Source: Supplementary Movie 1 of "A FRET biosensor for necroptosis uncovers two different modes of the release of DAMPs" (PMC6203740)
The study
The authors build a FRET biosensor, SMART, intended to follow necroptosis in single living cells. It is a modified fragment of the mouse MLKL kinase-like domain placed between ECFP (donor) and YPet (acceptor). They test it in cell lines under different death-inducing treatments.

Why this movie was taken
It is part of the basic test of the sensor. L929 mouse fibrosarcoma cells stably expressing SMART are treated with TNF plus the caspase inhibitor zVAD (TZ), a standard way to induce necroptosis in these cells; other movies show comparison treatments. Left: FRET/CFP ratio in pseudocolour (no colour key is visible in the frames). Right: the same field in DIC merged with SYTOX (cyan), a dye that stains nuclei once the plasma membrane is permeable. Widefield microscope, 60x oil lens. The printed clock runs from 60 to 150 min, presumably after TZ addition; the frame interval is not stated. Scale bar 20 µm.

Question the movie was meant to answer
How do the sensor ratio, cell shape and SYTOX staining behave over time in TZ-treated cells?

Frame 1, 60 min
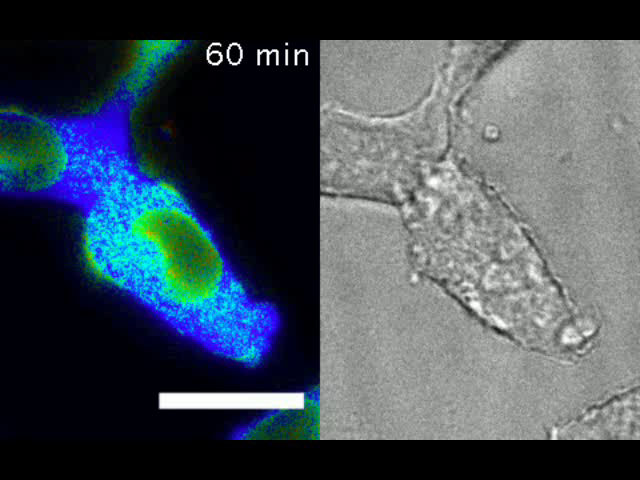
L929 fibrosarcoma cells carry TNF receptor 1, whose signal normally favours survival and inflammation, while caspase-8 holds the kinases RIPK1 and RIPK3 in check. From other work, TNF with zVAD removes that brake: RIPK1 and RIPK3 assemble into a necrosome, RIPK3 phosphorylates MLKL, and MLKL oligomerises and moves to the plasma membrane, which ruptures. SMART carries only a fragment of MLKL's kinase-like domain between ECFP and YPet, so it probably reports a conformational change or interaction linked to this activation. The experiment asks whether its FRET/CFP ratio shifts before the membrane fails.

At 60 min the cells still exclude SYTOX: no nucleus is stained, so their membranes remain a barrier to the dye. The central cell is elongated and attached, with neighbours extending processes beside it, and it shows neither swelling nor large blebs. Its granular cytoplasm and the small vesicle-like structures at its tip could be ordinary organelles or early stress. The sensor fills the cytoplasm and gives a different ratio in the nucleus, where its signal is weaker. Without a key or an untreated frame, this pattern cannot be read as necrosome activity; it serves as this cell's starting point, and upstream signalling may already be under way.

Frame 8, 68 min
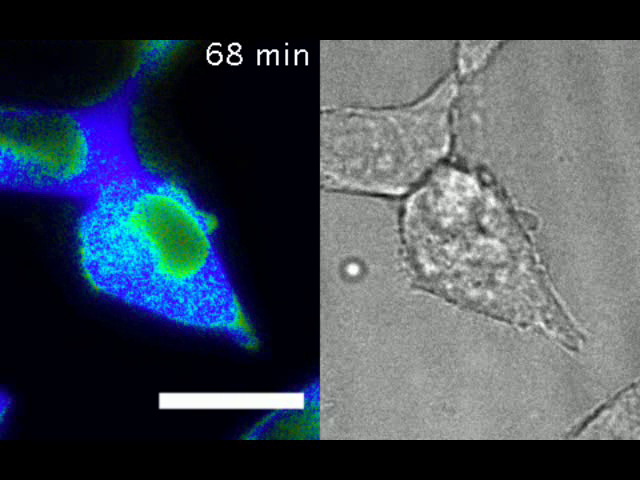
The central cell is pulling in its free end and gathering its body against the neighbour, while its membrane still holds. Its blunt tip narrows to a tapered tail between 62 and 66 min, the cell shortens, and its nucleus shifts slightly toward the contact, where the boundary with the neighbour becomes sharper. Actomyosin contraction with partial loss of adhesion at the tip probably drives this. Small protrusions form and disappear at the tip, and a bleb-like one is present on the flank at 68 min, suggesting local cortical remodelling. The vesicle-like structures noted at the tip were therefore probably surface protrusions rather than organelles.

Fibrosarcoma cells also retract and ruffle while migrating, so this cannot be assigned to TZ. SMART does not yet respond strongly: its ratio drifts only slightly in cytoplasm and nucleus, with the cytoplasm moving away from the nuclear value, most toward the tail. Thinning of that end, focus or early bleaching could each do this, so it is not evidence of signalling. No nucleus takes up SYTOX, so the cell is changing shape without detectable membrane permeabilisation.

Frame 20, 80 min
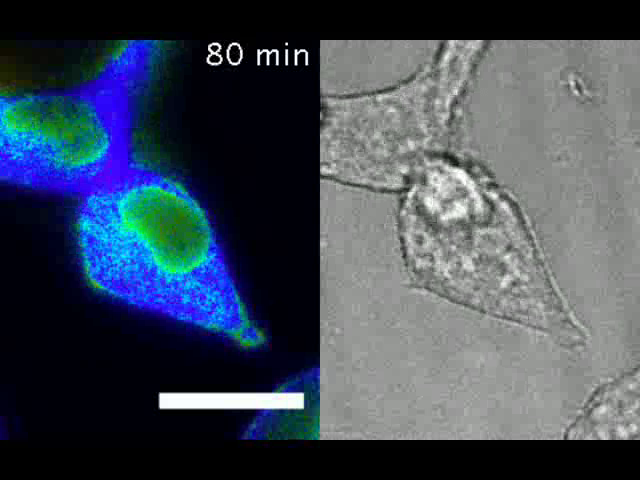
The central cell keeps remodelling its free end without further net retraction, so the shortening seen earlier was not a steady collapse. The tip swells into a rounded, SMART-filled lobe at 74 to 76 min, then narrows to a point by 78 min and stays anchored near the same place. The flank bleb is gone by 70 min. Such reversible protrusions fit cytoplasm pushed out under cortical tension and pulled back by recovering actomyosin, and they imply a working cortex and membrane. Lysing necroptotic cells typically swell instead.

At the end touching the neighbour, the cytoplasm becomes coarser and more contrasted by 80 min, perhaps because the cell thickens or organelles crowd there, although a focus change could contribute. The neighbour's nucleus moves toward the contact, consistent with ordinary motility.

SMART's small drift continues to about 72 min and then holds to 80 min, with nucleus and cytoplasm moving in the same sense. The cytoplasm ends slightly further from the nuclear value than it began, which bleaching, focus or cell thickness could explain. SYTOX remains excluded. Necrosome signalling is therefore not evident from the sensor, and the dye barrier holds.

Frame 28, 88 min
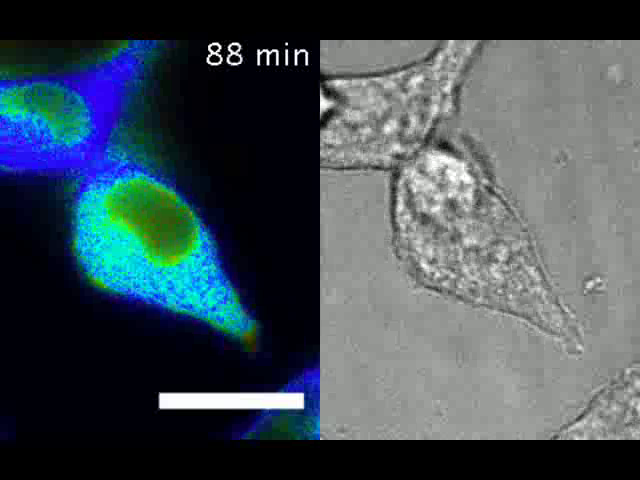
The central cell's SMART sensor begins to respond, while the membrane still excludes SYTOX. The ratio turns at about 82 to 84 min, first undoing its earlier small drift, and passes its 60 min value at about 86 to 88 min. In the cytoplasm it moves toward the value previously seen in the nucleus. The region beside the nucleus leads by about one 2 min time point, but by 88 min the tail has moved as far, and the nuclear ratio rises over the same minutes. The adjoining neighbour's cytoplasm moves, if anything, slightly the opposite way, which argues against a global imaging drift and fits cells committing at different times.

In the same laboratory's follow-up account, SMART's FRET/CFP ratio increases in necroptosis and needs RIPK3 and MLKL (PMC6551708). This shift is therefore probably a rise driven by that pathway, though the ratio alone cannot prove it. A freely diffusing sensor should even out within seconds, so the brief perinuclear lead may reflect cell thickness or a less mobile pool.

The tip inflates into a SMART-filled lobe at 82 to 84 min and withdraws by 88 min, so the cortex still recovers. Cytoplasmic granularity increases in both cells, so a focus change may contribute. There is no overall swelling yet.

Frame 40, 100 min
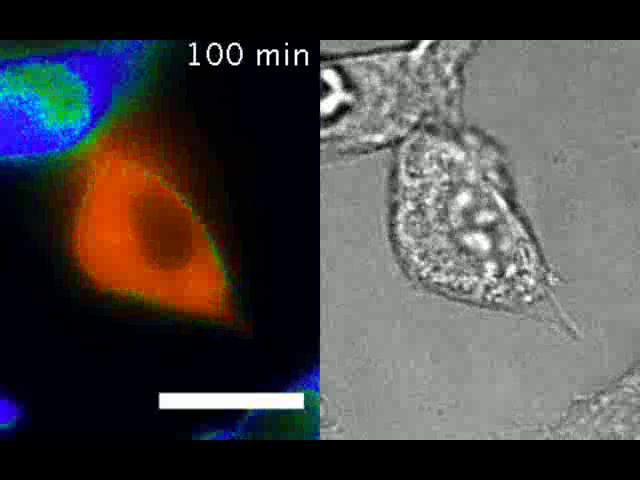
The central cell's SMART pool completes a cell-wide change of state while its membrane still excludes SYTOX. The cytoplasmic ratio advances steadily from 88 to 98 min, fastest after 92 min, and is uniform by 100 min, where it has lost its pixel-scale fluctuation: the display is at its limit, so the true end value is hidden. A course of about 16 min suits signalling that builds up rather than a single switch. In follow-up work the rise tracked MLKL oligomers reaching the membrane, and did not need SMART's own RIPK3 phosphorylation sites (PMC6551708). Altered pH or ions could still contribute. The nucleus reaches the limit first, at about 96 to 98 min, having started nearer to it; the change either occurs there or arrives by exchange of sensor. The neighbour's cytoplasm does not follow, strengthening the case for cell-by-cell commitment.

Shape now follows the sensor. The tail empties into a thin, still-anchored strand by 98 to 100 min as the body becomes broader and blunter, and a bulge grows on the flank beside the contact, probably early cortical failure or swelling. The nucleus keeps its width, so it is not yet condensing. Bright bodies, probably nucleoli, stand out inside it, perhaps as chromatin or focus changes.

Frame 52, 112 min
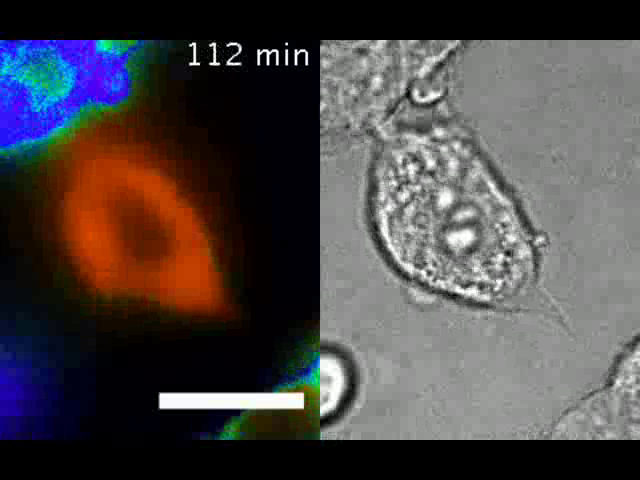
The central cell holds SMART in its shifted state while its body rounds up, and its membrane still keeps SYTOX out. The cytoplasmic ratio stays at the display limit reached at 100 min, so any further change is hidden. The sensor signal dims and its edges blur while the signal summed over the cell falls little, which suits a thickening cell or focus drift more than bleaching or loss of sensor; the much smaller dye stays out.

The flank bulge merges into a smooth, broader outline by about 106 min, so it was not lasting cortical failure. Small blebs sit at the tail base and, by 112 min, on the lower side, while the tail thins to retraction fibres. This fits weakening adhesion and perhaps early water entry, but not rupture.

The upper neighbour forms a bleb at the contact by 112 min without a ratio shift, so blebbing alone does not mark the sensor response. The cell at the lower edge is a second responder: its SMART ratio starts to move at about 104 to 106 min and has shifted plainly in cytoplasm and nucleus by 112 min, about 20 min behind the central cell, as its margin thickens.

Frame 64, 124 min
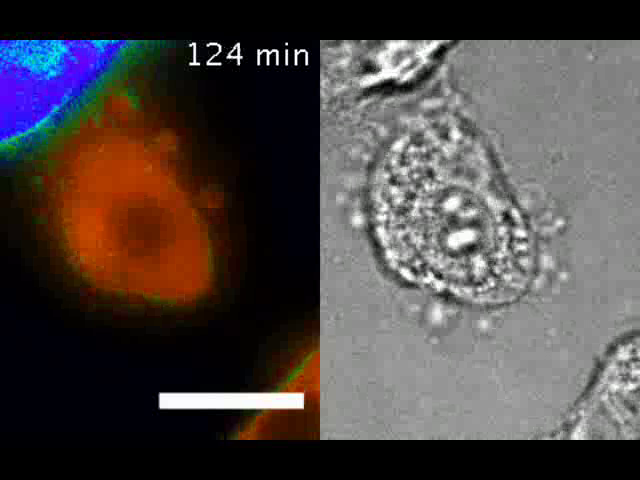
The central cell passes abruptly from slow contraction to widespread surface blebbing, well after its SMART response, yet SYTOX still does not stain the nucleus. From 112 to 122 min it withdraws its tail and retraction fibres and draws its body into a smooth oval, so adhesion keeps weakening while its outline holds.

By 124 min small vesicle-like blebs surround most of its margin, the nucleus looks rounder and more sharply bounded, and the cytoplasm coarsens. Some blebs carry SMART, so they enclose cytoplasm. Active MLKL probably damages the plasma membrane, letting in ions and water; in other necroptotic cells, ESCRT-III sheds damaged membrane as bubbles (PMC9622947). Whether these blebs have detached is unclear.

SMART keeps its shifted ratio. Its signal brightens at 122 min, so the earlier dimming was probably mostly shape or focus rather than bleaching; the drop at 124 min could reflect swelling, focus or early leakage. The lower cell completes its own shift, reaching the display limit at about 120 to 122 min, so its response spans roughly the same 16 min as the central cell's. The upper neighbour retracts its bleb and remains unshifted.

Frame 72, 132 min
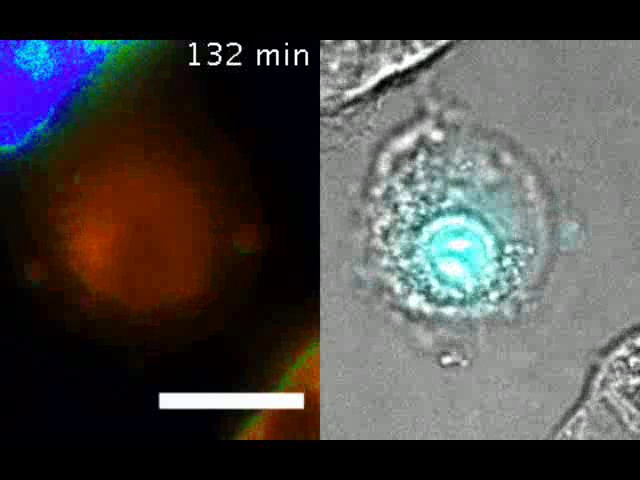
The central cell's plasma membrane fails: SYTOX first enters its nucleus at 126 min, a little over 40 min after SMART began to shift, and staining builds steadily to 132 min. This gradual filling suggests limited leaks, probably MLKL-dependent, that admit dye over minutes. Water enters over the same 2 min: the oval cell of 122 to 124 min is a rounder, swollen body by 126 min, a pale, organelle-poor zone opens beside the nucleus, and granules crowd opposite. From 128 min this pale zone also takes up weak SYTOX, so dye is binding outside the nucleus. Most small blebs vanish from the margin as the cell expands; the few that remain include one carrying SMART and faint SYTOX, perhaps bound to RNA.

SMART dims sharply by 128 min and the nuclear shadow fades by 132 min, while the displayed ratio stays at its limit. Sensor is probably leaking and being diluted, though thickness and focus contribute; the drop at 124 min may have been the start. The shifted lower cell still excludes SYTOX, as does the upper neighbour, so sensor response and rupture are separable steps.

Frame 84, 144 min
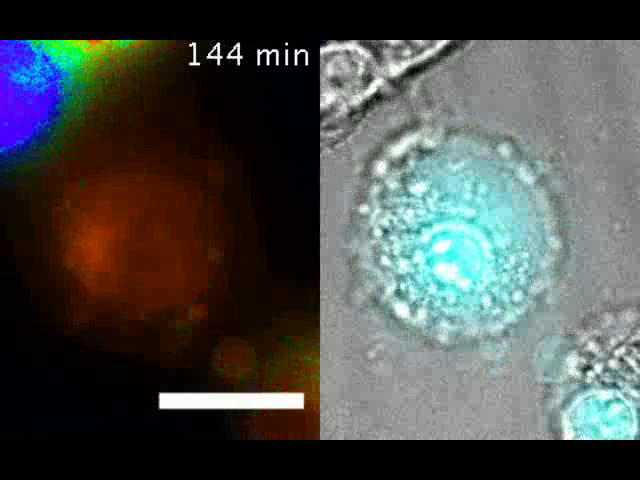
The lower cell's membrane now fails too, repeating the central cell's order: SMART shift, retraction, blebbing, then dye entry. Its spread margin retracts by 136 min, and a large, SMART-carrying bleb with no obvious SYTOX balloons out by 138 min as the cell's sensor signal drops. SYTOX first stains its nucleus at 140 min and brightens to 144 min, while the bleb stains faintly from 142 min. Dye entry comes about 35 min after its shift began and about 20 min after that shift reached the display limit. MLKL pores probably admit water and ions before enough dye enters to be seen.

In the central cell, SYTOX spreads through the cytoplasm and the nuclear outline loses contrast. The dye may be binding RNA, or nucleic acid may be leaking from the nucleus. Some dim SMART persists, so the ruptured cell retains a little sensor, but its ratio is no longer informative: in this study's apoptosis movie, dim lysed remnants drift to shifted values as well. Small vesicles change position around it, suggesting some have detached.

SYTOX-free cytoplasm at the upper neighbour's margin shifts its SMART ratio steadily from about 132 to 144 min while the neighbour's nucleus-containing body, directly beside it, does not. Sensor should mix within one cell, so this bright signal is probably an overlapping third responder.

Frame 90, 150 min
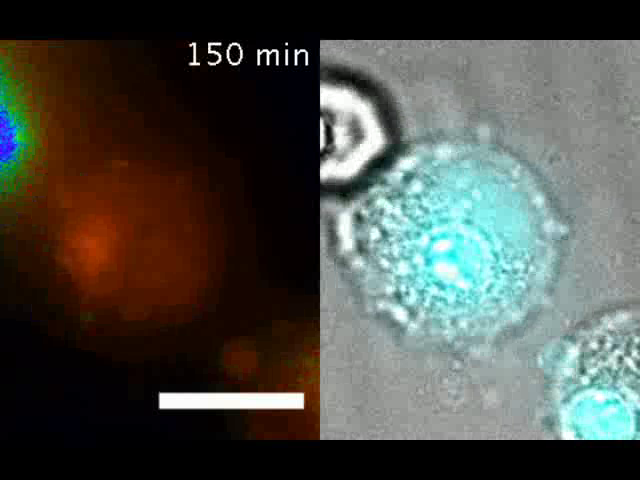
The upper neighbour ends as a compact, highly refractile body against the dead central cell, with its membrane still holding. Its unshifted, SMART-filled body had been drawing in, and a rounded outline was already distinct by 146 min; the flat margin beside it then disappears between 146 and 148 min. The refractile body excludes SYTOX and its SMART core is still unshifted, so this rounding cannot be called necroptosis. Adhesion loss with actomyosin recoil is likely, though a loose cell drifting in cannot be excluded. The altered rim around it is probably out-of-focus light.

The neighbouring margin that carried shifted SMART had moved further toward the display limit at 146 min and leaves the focal field with that same 2 min change, leaving a dim, shifted haze. It was free of SYTOX when last seen, so whether this probable third responder ruptured is unknown.

The two ruptured cells change little, having lost control of their contents. SYTOX stays in the central cell's nucleus and cytoplasm, and the nuclear outline fades further. A dim SMART pocket persists beside the nucleus, perhaps bound or trapped. The lower cell's nucleus and bleb stain more strongly, so dye entry continues. Across the movie, two cells shifted SMART before dye entry, which supports an early necroptotic response but does not by itself prove specificity.

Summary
In L929 cells, TNF signalling with caspases blocked by zVAD is known to let RIPK1 and RIPK3 form necrosomes that activate MLKL, which permeabilises the plasma membrane. Here SMART reports a change inside the cell, while SYTOX reports loss of the membrane barrier.

From 60 to 80 min the central cell shortens and remodels its tip, with an intact membrane and only a small ratio drift opposite to the later response. Its SMART ratio turns at 82 to 84 min, passes its starting value by 88 min and reaches the display limit at 100 min. The cell then retracts its tail, rounds up and, by 124 min, blebs around most of its margin. SYTOX enters its nucleus at 126 min as the body swells and SMART dims, probably through leakage, dilution and focus change. The lower cell follows, shifting from about 105 to 121 min, with dye entry at 140 min. Cytoplasm along the upper neighbour's margin, probably a third cell, shifts from about 132 min, while the neighbour's own body stays unshifted and SYTOX-free. Commitment is therefore staggered between cells.

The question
The movie answers the descriptive question clearly for the central cell and partly for the population. The ratio changes first (near its starting value at 80 min, at the display limit by 100 min), then the cell rounds and blebs (112 to 124 min), and SYTOX enters last (126 min onward, strong at 132 min). The lag from first shift to dye entry is about 42 to 44 min in the central cell and about 35 min in the lower cell, which is only partly in view. Dim SMART persists after rupture, but its ratio is not reliable: dim lysed remnants in the study's apoptosis movie also drift to shifted values. The frames carry no key; follow-up work reports that the FRET/CFP ratio increases in necroptosis (PMC6551708). This movie alone cannot show specificity. Among its comparison movies, cells given TZ with the RIPK3 inhibitor GSK'872 show no such shift, and the apoptosis and CCCP movies show none before lysis.

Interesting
First, the two responders exclude SYTOX for about 26 and 20 min after their ratios reach the display limit, and both bleb before dye entry. If SMART tracks MLKL oligomers reaching the membrane, as the follow-up account proposes (PMC6551708), the wait lies mostly after that step. Membrane repair by ESCRT-III shedding might delay rupture, or membrane MLKL may have to build to a threshold, as in HT29 cells (PMC7305196). The delay is clear, its cause uncertain. Imaging SMART with tagged CHMP4B and tagged MLKL, and depleting CHMP4B, would separate these.

Second, SMART shifts in the nucleus as well as the cytoplasm, over the same minutes, and the nucleus reaches the display limit 2 to 4 min earlier from a nearer starting value. Signalling might reach the nucleus, or sensor might exchange between compartments; out-of-focus cytoplasmic light also contributes. Confidence is moderate to low. Confocal imaging of SMART confined to each compartment would distinguish these.

Third, next to the dead cell an unshifted, SYTOX-free body becomes compact and refractile by 148 min, just as the shifted margin beside it vanishes. Contents released by the dead cell might trigger detachment, or a contracting, dying neighbour might pull it free. Loose refractile bodies also pass through the field, one at the left edge from about 82 to 100 min and one carrying unshifted SMART from about 102 to 114 min, so a drifting cell is plausible. Confidence is low. Wider-field tracking, then conditioned medium from lysed cells, would test this.

